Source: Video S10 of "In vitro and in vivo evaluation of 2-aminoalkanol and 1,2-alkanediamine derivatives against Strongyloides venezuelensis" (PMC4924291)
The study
The authors synthesised sphingosine-related aminoalcohols and diamines and tested them on cultured infective third-stage larvae (L3) of the nematode Strongyloides venezuelensis, on mouse macrophages (for toxicity) and in infected mice.

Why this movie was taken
It records larval motility 24 h after adding diamine 18 (tert-butyl N-(1-aminohexadecan-2-yl) carbamate); companion videos show 48 and 72 h. About 100 decontaminated L3 per well were kept in water at 28 °C in 96-well plates, with compound at 1, 10, 35, 70 or 350 µM. Larvae were stimulated with natural light for 2 min and filmed on an inverted optical microscope; there is no fluorescent marker. The movie is an edited sequence: the first frame carries a title ("Diamine 18, In vitro, 24 h") and the label "Untreated"; the last is labelled "350 µM Diamine 18". Both are dark, probably fades. Which doses appear in between is not stated; read the labels. No clock or scale bar is visible in these two frames, and frame interval and playback speed are not given.

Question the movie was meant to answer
Does larval motility at 24 h differ between untreated larvae and larvae given diamine 18, and does it depend on dose?

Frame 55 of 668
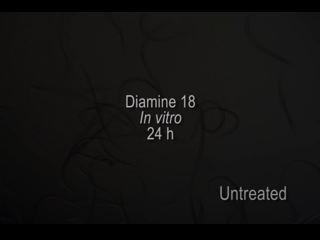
These are infective third-stage larvae of *Strongyloides venezuelensis*, the non-feeding stage that seeks out a host and penetrates its skin. Each larva is a slender tube of cuticle and longitudinal muscle around pressurised fluid. In nematodes generally, cholinergic motor neurons contract muscle on one side while GABA-releasing neurons relax the other, and the stiff, pressurised body turns this alternation into travelling bends. L3 power this movement from stored reserves, largely lipid, so sustained motility reports on nerve, muscle and energy supply together.

The experiment asks whether 24 h in diamine 18 stops that movement. With its 16-carbon chain and amine-derived head, the compound resembles sphingosine; it might disturb membranes or sphingolipid metabolism, but motility alone cannot identify the target.

The untreated larvae here set the baseline. Many, unstained and faint under the title fade, hold curved bodies: some are arched, one near the middle is looped, and several cross in a tangle beside it, while a few lie straighter. Such varied bending fits larvae with working, unevenly contracted muscle, and no body looks obviously broken or collapsed. A still posture cannot prove activity, however, since a motionless larva can also be curved; the following frames must show whether these bends change.

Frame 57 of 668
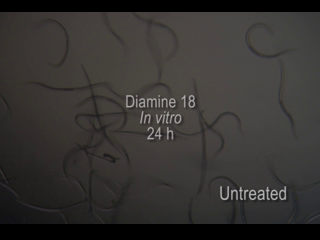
The untreated larvae are actively bending, which settles the doubt left by the first still: their neuromuscular system is working. At the upper right, a larva that was a shallow arc has curled one end into a hook. Near the middle, the closed curves have opened into an S-shaped body crossed by a second, bent one, so the "looped larva" I described was probably two overlapping animals.

The bends deepen or reverse along single bodies while some neighbours, such as the straight larva crossing the tangle, barely shift. Water flow or stage drift would have carried them together, so the larvae's own muscles are probably driving the change, with contraction shifting between sides and along the body. The steadier larvae may be pausing, as L3 often do between bouts of movement.

The brightening fade makes some bodies newly visible, but it cannot reshape them. Without a known frame interval, I can't give a bending rate.

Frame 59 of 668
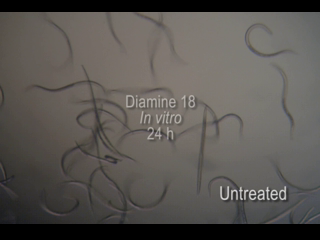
The untreated larvae keep undulating, and the bends now reverse within single bodies, as expected when contraction alternates between opposing muscle fields. Just right of the title, one larva keeps its arched end almost unchanged while the trailing part of its body switches from a trough to a low crest. The larva crossing it changes from an S to a single arch. Because one part of a body reverses while another holds, local muscle control explains this better than passive drift does.

Other larvae are at different phases: the upper-left one relaxes from a deep C to a shallow arc, whereas the hooked larva at upper right barely changes, so its curl is a held posture over this interval. The straight larva below the title also stays stiff. Activity therefore varies even without drug, and a few still larvae in a treated well would not by themselves show toxicity. The light stimulus may be contributing to this activity, but these frames cannot test that.

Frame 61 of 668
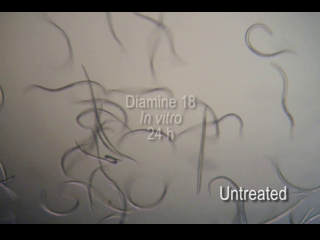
The untreated larvae show no measurable bending over this interval. Even the animals that had just reversed or relaxed their curves, such as the arched larva beside the title and its crossing neighbour, keep the same outline, and only the fade continues to lift.

Independent animals at different phases of undulation are unlikely to stop all at once, since each larva's nervous system drives its own muscles. A repeated source frame in the edited movie is therefore more likely than a shared pause, so this stillness is not evidence of lost motility. It also means that frame counts may not track the larvae's real time evenly, which matters when treated wells are compared with this baseline: immobility there should persist across many frames before it is attributed to the compound.

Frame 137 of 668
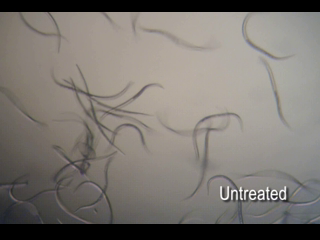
The untreated larvae sustain vigorous thrashing, confirming that the stillness in the last note was no lasting loss of motility. The upper-right larva opens its hook and then swings repeatedly between opposite curves, and the neighbour below it reverses its bend several times before nearly straightening. My "held posture" was only a brief phase. Both stay in nearly the same place, so alternating muscle contraction is reversing their bends without much net travel, as expected for slender worms in water with little to push against.

The stiff larva right of centre was pausing rather than paralysed: it first hooks its lower tip, then bows its lower body to one side and, later, to the other, so its muscles work on both sides. Two animals contrast with this: the straight one through the tangle and the arched one beside the "Untreated" label keep almost the same shape throughout. They may be quiescent or dead; posture cannot say which. The control therefore has a small inactive minority, and a drug effect must show as many more larvae losing these reversals.

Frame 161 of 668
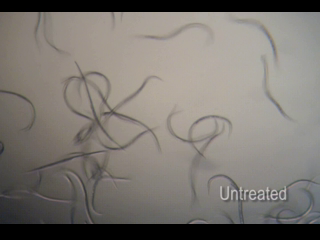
The untreated larvae keep thrashing, and several complete a half-cycle of bending, so their motor circuits are still alternating contraction between opposing muscle fields. The upper-right larva holds its C, straightens, then bends the opposite way; its neighbour below bows into an opposite curve later and begins to relax. The larva at top centre holds a hooked trough before reversing it into a crest. These different timings again argue for independent neural drive rather than flow.

In the tangle, one larva appears to fold into a tight hairpin and then open out, suggesting that its pressurised body and elastic cuticle can recover from extreme bending. Contact between bodies may add some passive displacement there. The formerly stiff larva right of centre keeps curving strongly along its lower body, so its activity is sustained and not a single twitch. The straight larva through the tangle and the arched one beside the label remain unchanged, so the inactive minority persists within an otherwise vigorous control.

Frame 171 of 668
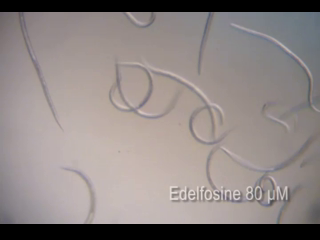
The untreated larvae thrash right up to the cut. At the left edge, one unrolls its C into an S-like curve, the upper-right larva reverses its bend, and an animal in the tangle holds a tight ring. The arched larva beside the label shifts sideways in the last moments, but it keeps its arch, and a U-shaped neighbour lies across its lower body at that moment. It may have been pushed, so this does not show that its own muscles work; the straight one in the tangle still does not bend.

The movie then shows a different well, in edelfosine at 80 µM. Edelfosine is a membrane-active ether lysophospholipid analogue known to affect lipid signalling in other cells, and is probably here as a reference drug, since the companion diamine 17 movie carries the same clip. These larvae look intact: several are looped or deeply curved, while two at the top are straighter. Curvature in one still cannot distinguish movement from a fixed posture. Their fewer, larger-looking bodies may reflect a different field or magnification, so neither indicates death or swelling.

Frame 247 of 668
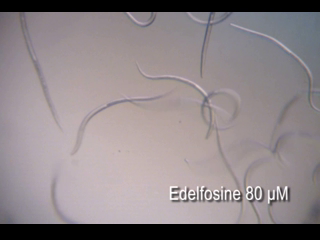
Many larvae in 80 µM edelfosine still thrash, so the compound has not abolished neuromuscular function or exhausted the energy supply in this well. The central coils unwind, and one of the larvae there passes from an arch through a nearly straight shape into a deep trough, then arches again. The lower-left larva reverses its C, and a ring beside the centre opens before another coil forms there. The tight curves I couldn't interpret in the first still were therefore mostly phases of movement. Some bodies smear within a single frame, a sign of fast bending.

A subset stays fixed: the straight larva at left, the long one at upper right and the hook at the top edge keep their shapes, while the short straight body beside them shifts only slightly. These may be paralysed, dead or resting, and their cuticles look intact. Moving bodies make up a similar share of the visible body area as in the untreated clip, roughly 60% in each, so this field gives no sign that the inactive share has grown.

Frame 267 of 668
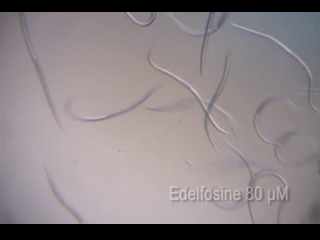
The larvae in edelfosine still generate coordinated waves, not just twitches, so their motor circuits can pass contraction along the body. In the long arched larva left of centre, the end nearest the straight animal kicks outward first. The reversal then spreads along the body, turning the arch into an S and finally into a trough. The central ring holds briefly, then uncoils into a gentle curve, and the larva crossing it straightens its lower half more slowly.

Pace differs between animals. Just above the label, a larva keeps one tip nearly in place while its body swings from trough to crest and blurs again, whereas the lower-left larva opens its C and then holds that shape. Pauses like this also occurred in the control, so they need not reflect drug damage.

The straight left larva, the long upper-right one, the top hook and the short straight body beside it remain essentially fixed. Their longer stillness strengthens the case for an inactive subset, but does not distinguish death from paralysis or rest.

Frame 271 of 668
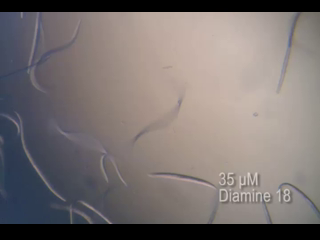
At least two larvae still appear to be bending fast after 24 h in diamine 18 at 35 µM, the first diamine well shown, so this dose has probably not silenced every animal's nerves and muscles. The larva at the centre and the one left of it smear into a spindle along the midbody, with faint tips beyond narrow, sharper points. That pattern fits a thrash in which midbody and ends swing in opposite directions around nearly still nodes. Drift would blur the whole body, and a focus or illumination fault would not spare the crisp neighbours.

Other larvae are sharp: the straight one at upper right, the long one at lower left and the gently arched one beside the label. They may be pausing, slowed or paralysed; one frame cannot tell. No body looks obviously ruptured, so gross cuticle failure is not evident. The edelfosine larvae do not change in the last step before the cut, but this looks like one more repeated frame, not a loss of motility.

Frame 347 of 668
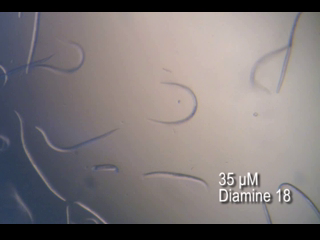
Diamine 18 at 35 µM has not abolished movement after 24 h: at least six larvae still alternate contraction across opposing muscle fields or fold and unfold. The central larva, blurred before, bows to one side and then the other several times, with a short nearly straight pause, and ends in a deep C, all nearly in place. Its neighbour to the left coils into a ring, uncoils into an S and ends in a trough. At the upper left a larva swings through S shapes into a deep C, and at the upper right another bends across a straight neighbour. The larva beside the label, which might have been paralysed, switches repeatedly between arched and nearly straight. Neural drive, muscle and energy supply therefore still work in these animals.

Below the ringed larva, a sixth animal extends and then folds into a compact bundle that persists to the end of this interval. This is probably tight folding rather than true shortening, since parallel segments are visible; vigorous coiling or abnormal sustained contraction could explain it. The long lower-left larva and the straight ones at upper left and upper right stay fixed. That inactive subset may reflect partial toxicity, but rest and sampling remain possible, as in the control and edelfosine wells.

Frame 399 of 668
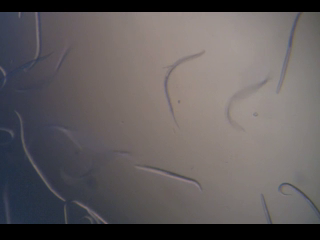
At 35 µM, diamine 18 still leaves several larvae able to bend fast and recover from extreme postures at 24 h. The compact bundle unfolds into a full-length body, deepens into a trough, then reverses toward an arch. It was therefore temporary tight folding, and sustained abnormal contraction now looks unlikely.

The central larva passes repeatedly between a C and a near-straight shape, then bends the opposite way, smearing at midbody during fast swings. Its neighbour to the right also reverses its curve and gradually moves away from the straight upper-right larva, so its thrashing may yield some net travel, though drift could contribute. The curved larva at upper left keeps swinging too. These animals retain working motor circuits and usable energy reserves.

The long lower-left and straight upper-right larvae stay fixed, but the straight upper-left one bends its lower end late, so it may have been only pausing. Even so, moving bodies make up a smaller share of the visible body area than in the untreated clip, roughly 40% against 60%, so a partial effect at this dose remains possible; one field cannot establish it.

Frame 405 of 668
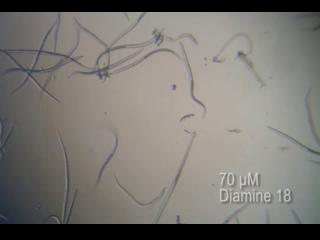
At 35 µM the larvae thrash right up to the cut: the central one goes from a C through a blurred, nearly straight phase into the opposite curve, and its right-hand neighbour smears at midbody again, so their motor circuits still alternate contraction.

In the next well, at 70 µM, more bodies look straight or gently bowed and sharply outlined. Only the S-shaped larva left of centre clearly has a blurred end, so at least one animal is probably still swinging. The other larvae could be paralysed or pausing, as some did in earlier wells.

The U-shaped body at lower centre has a ragged end, which could be tissue breakdown, a cuticle left from an earlier moult, or attached debris. Two pale, soft-edged bodies at upper right more likely lie out of the focal plane than have lost their contents, so they are not evidence of damage. Dark clumps sit where some bodies cross or end; they may be debris or poorly soluble, long-chain compound coming out of solution. Toxicity is plausible, but needs sustained immobility to support it.

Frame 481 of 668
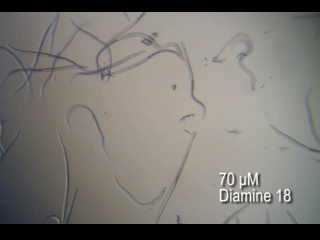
At 70 µM, diamine 18 leaves at least five larvae bending after 24 h, so neural drive and muscle have not failed throughout this well. The larva left of centre curls into a hook, reverses into a C, then alternates again with smeared ends, and it also shifts toward the upper left, so thrashing may be giving it some net travel. One of the pale pair at upper right bends from straight into S and C shapes; its arched partner barely changes. In the crowd at the left, a thin larva swings its free end, and a straight one curves late, showing that it had only been pausing.

Near the top, a larva flattens and arches repeatedly, and the dark clump moves with it and tugs the thin body beyond. The clump is therefore stuck to the larvae, perhaps as aggregated compound or debris, and may tether them.

The ragged U-shaped larva, the straight one crossing beside it, the kinked central one and the long lower-left one stay fixed. The moving share of the visible body area is roughly a quarter, down from about 40% at 35 µM, suggesting partial dose-dependent loss of motility, though paralysis, death and sampling remain unresolved.

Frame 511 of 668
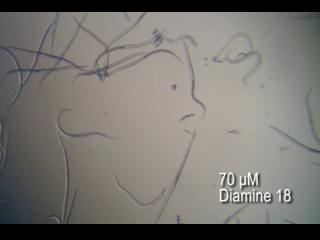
At 70 µM, some larvae still produce rapid power strokes, so motor neurons and muscle can deliver near-full contractions after 24 h. The larva left of centre deepens its arch, blurs as it flips, and then holds the opposite curve while one tip slowly hooks. It therefore alternates a quick stroke with a pause, much as the controls did.

The pale larva at upper right swings its free end outward, then back into a broad S. The top one flattens its arch, dragging the dark clump and the thin body beyond, which supports attachment. The kinked central larva changes abruptly from dark to pale near midbody, which is probably normal: infective *Strongyloides* larvae have a long oesophagus, about 43% of body length in *S. stercoralis* (PMC11784425), ahead of a granular intestine.

The crowded larvae at the left keep bending, and a nearly straight larva at the right edge slowly curves its free end, then relaxes it, a weaker and slower movement than the strokes elsewhere. The ragged U, its straight neighbour, the kinked central larva and the long lower-left one remain fixed, so a partial effect is still plausible.

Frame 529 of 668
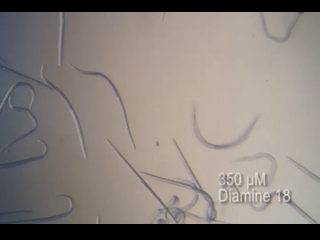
At 70 µM, active larvae keep bending up to the cut. The pale one at upper right swings its free end outward, while one at the left edge sweeps the lower part of its body toward its neighbours and then holds it. The larva at the right edge now bows its free end gently the other way, so it can use muscle on both sides. The hooked larva left of centre at first moves only its tip, then releases the hook in a fast, blurred swing, ending its pause. The ragged U, its straight neighbour and the kinked larva stay fixed, so motility is still mixed.

In the next well, at 350 µM, some larvae may still be moving. The U-shaped one right of centre has smeared ends around a clearer midbody, as expected if muscle is swinging both ends, and the tangle below also looks blurred; depth differences could contribute. Several straight, S-shaped and hooked neighbours are sharp, so they may be paused or paralysed. No body looks obviously ruptured.

Large dark clumps are not conspicuous despite the fivefold higher dose, which weakens my suggestion that those at 70 µM were precipitated compound; debris now seems likelier.

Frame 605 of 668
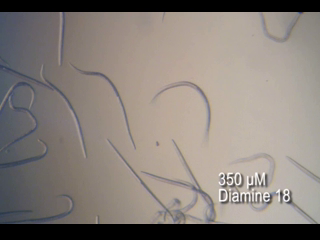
At 350 µM, nearly all the larvae stay immobile while one keeps thrashing, the clearest loss of motility so far. The mover right of centre tightens its U into a near-ring and releases it, then flips back and forth between opposite curves several times, smearing at midbody around two sharper nodes, before holding an arch. It travels toward the upper left while its neighbours stay put, so the strokes, not drift, are probably moving it. Its motor circuits, muscle and energy supply still support fast, full bends.

Around it, the straight, S-shaped and hooked larvae hold their outlines through these strokes, apart from slight tip shifts. The tangle also keeps its shape, so the blur I noted there was probably depth, not motion. The moving share of the visible body area is roughly 13%, after about 40% at 35 µM and a quarter at 70, so the pattern fits dose-dependent inactivation, though one field per dose is thin evidence.

The contrast looks more all-or-none than a uniform slowing, perhaps because larvae differ in uptake or tolerance; in dye tests on L3 of this species, crossing the cuticle appeared to govern activity (PMC11434980). The mixed fixed postures cannot separate paralysis from death.

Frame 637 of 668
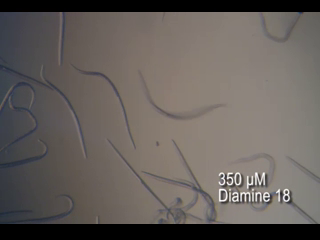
The one active larva at 350 µM still drives full, fast bends as the clip fades. It first curls one end inward, tightening its arch into a near-ring, then releases it in a rapid burst. Its midbody smears between narrower nodes as it straightens and swings, before it ends in the opposite curve. The slow curl followed by quick strokes resembles the hold-and-flip pattern at 70 µM, so its muscles are not visibly weakened, though that cannot exclude subtler damage.

This larva also acts as an internal control: the clip is not frozen, and the well still permits movement. The straight, S-shaped and hooked neighbours hold their postures throughout, so their stillness probably reflects inactivation by the compound, though resting larvae cannot be excluded. The slight shift of the S-shaped larva's tip and of one end in the tangle could be weak twitching or water stirred by the thrashing. Whether the still larvae are dead or could recover needs longer observation or washout.

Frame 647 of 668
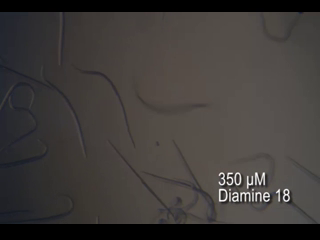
The one active larva at 350 µM completes at least one full bending cycle as the clip fades, so its motor circuits are still alternating contraction between opposing muscle fields. Its body goes from a trough to a full arch, flattens with a smeared midbody between two sharper nodes, and returns to a trough close to its starting shape. I saw no hold this time, so the slow-curl-then-flip pattern I described is only one of its modes; it can also swing continuously. At ordinary video speed this would be a few cycles per second, comparable to swimming in other small nematodes, but the playback rate is unknown.

The larva ends slightly displaced toward the upper left, probably as a small net result of thrashing. The straight, S-shaped and hooked neighbours hold their postures through the cycle; faint changes at their tips are no larger than the dimming could cause. This still favours a mostly inactivated population with a rare fully active survivor.

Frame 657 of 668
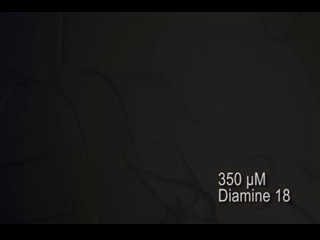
The one active larva at 350 µM makes another reversal as the clip fades, so its motor neurons still switch contraction from one side of the body to the other. Its trough first deepens into a sharply outlined U, where the bend is probably slowest before turning. The body then smears while the end nearer the label stays clearer, and it reaches a faint, shallow arch. It changes little after that, but a pause, an editing freeze and the near-darkness are equally possible, so I would not call this a loss of motility.

The straight, S-shaped and hooked neighbours keep their outlines for as long as they can be seen. Across the wells, this supports diamine 18 inactivating a growing share of larvae by 24 h, incompletely even at the highest dose shown. One field per dose cannot give a reliable fraction, and stillness alone cannot distinguish death from reversible paralysis or identify the target.

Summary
*Strongyloides* L3 swim by contracting opposing longitudinal muscles against pressurised body fluid, powered by stored reserves, so bending tests nerve, muscle and energy supply together. With no clock, times are frame numbers. Untreated larvae (55–about 170) thrashed at independent phases, reversing curves largely in place; some paused, and the straight larva in the tangle never visibly bent. In 80 µM edelfosine (171–about 270), probably a reference drug, many larvae still passed waves along their bodies while a subset stayed fixed. In 35 µM diamine 18 (271–about 404), at least six larvae bent strongly, and one folded into a compact bundle and later reopened. At 70 µM (405–about 528), some larvae moved, including one left of centre, a pale one at upper right, several in the left crowd and, slowly, one at the right edge, while the ragged U and its straight neighbour stayed still. At 350 µM (529–657), one larva kept flipping between opposite arches while nearly all its neighbours held their postures. Loss of motility therefore spread through the population, while the larvae that kept swimming mostly kept strong strokes.

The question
Partly. Motility at 24 h does appear lower with diamine 18, and the loss appears to grow with dose. The share of visible body area that moves is roughly 60% untreated and 60% in edelfosine, then about 40% at 35 µM, 25% at 70 µM and 13% at 350 µM. The swimmer at 350 µM shows that the last clip was running and that inactivation was incomplete. However, each dose has one short field, and the shares depend on how larvae are outlined, most of all in the crowded control. The untreated and edelfosine clips also appear in the companion diamine 17 movie, so the control is a single shared field. The control contains still larvae, and 1 and 10 µM are not shown. The movie gives no potency, and stillness cannot separate death from reversible paralysis.

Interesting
1. Larvae seem to fail individually rather than slow together: the 350 µM survivor makes fast, full bends among still neighbours, reversing its curve 14 times in about 130 frames. A 35 µM swimmer reversed about 16 times in a similar span, and one untreated larva 6 times in about 105. The slow right-edge larva at 70 µM is an exception. This could reflect differences in uptake, tolerance or remaining reserves. Moderately sure of the pattern, unsure of the cause. Track single larvae through time, then measure compound and lipid in movers and non-movers.

2. Immobile larvae hold straight, S-shaped and hooked postures rather than one shared shape. This argues weakly against uniform spastic or flaccid paralysis and might mean arrest in different postures, or death. Low confidence. Test touch and warmth responses, recovery after washout, viability dyes and muscle calcium.

3. At 70 µM, a dark clump moves with a bending larva and drags a thin body beyond it. Attachment is fairly certain; its material is unknown. Debris, precipitated compound or sticky surface material could tether larvae and reduce apparent motility, although such clumps were inconspicuous at 350 µM. Image vehicle and larva-free wells, chemically analyse the clumps, and score free and attached larvae separately.

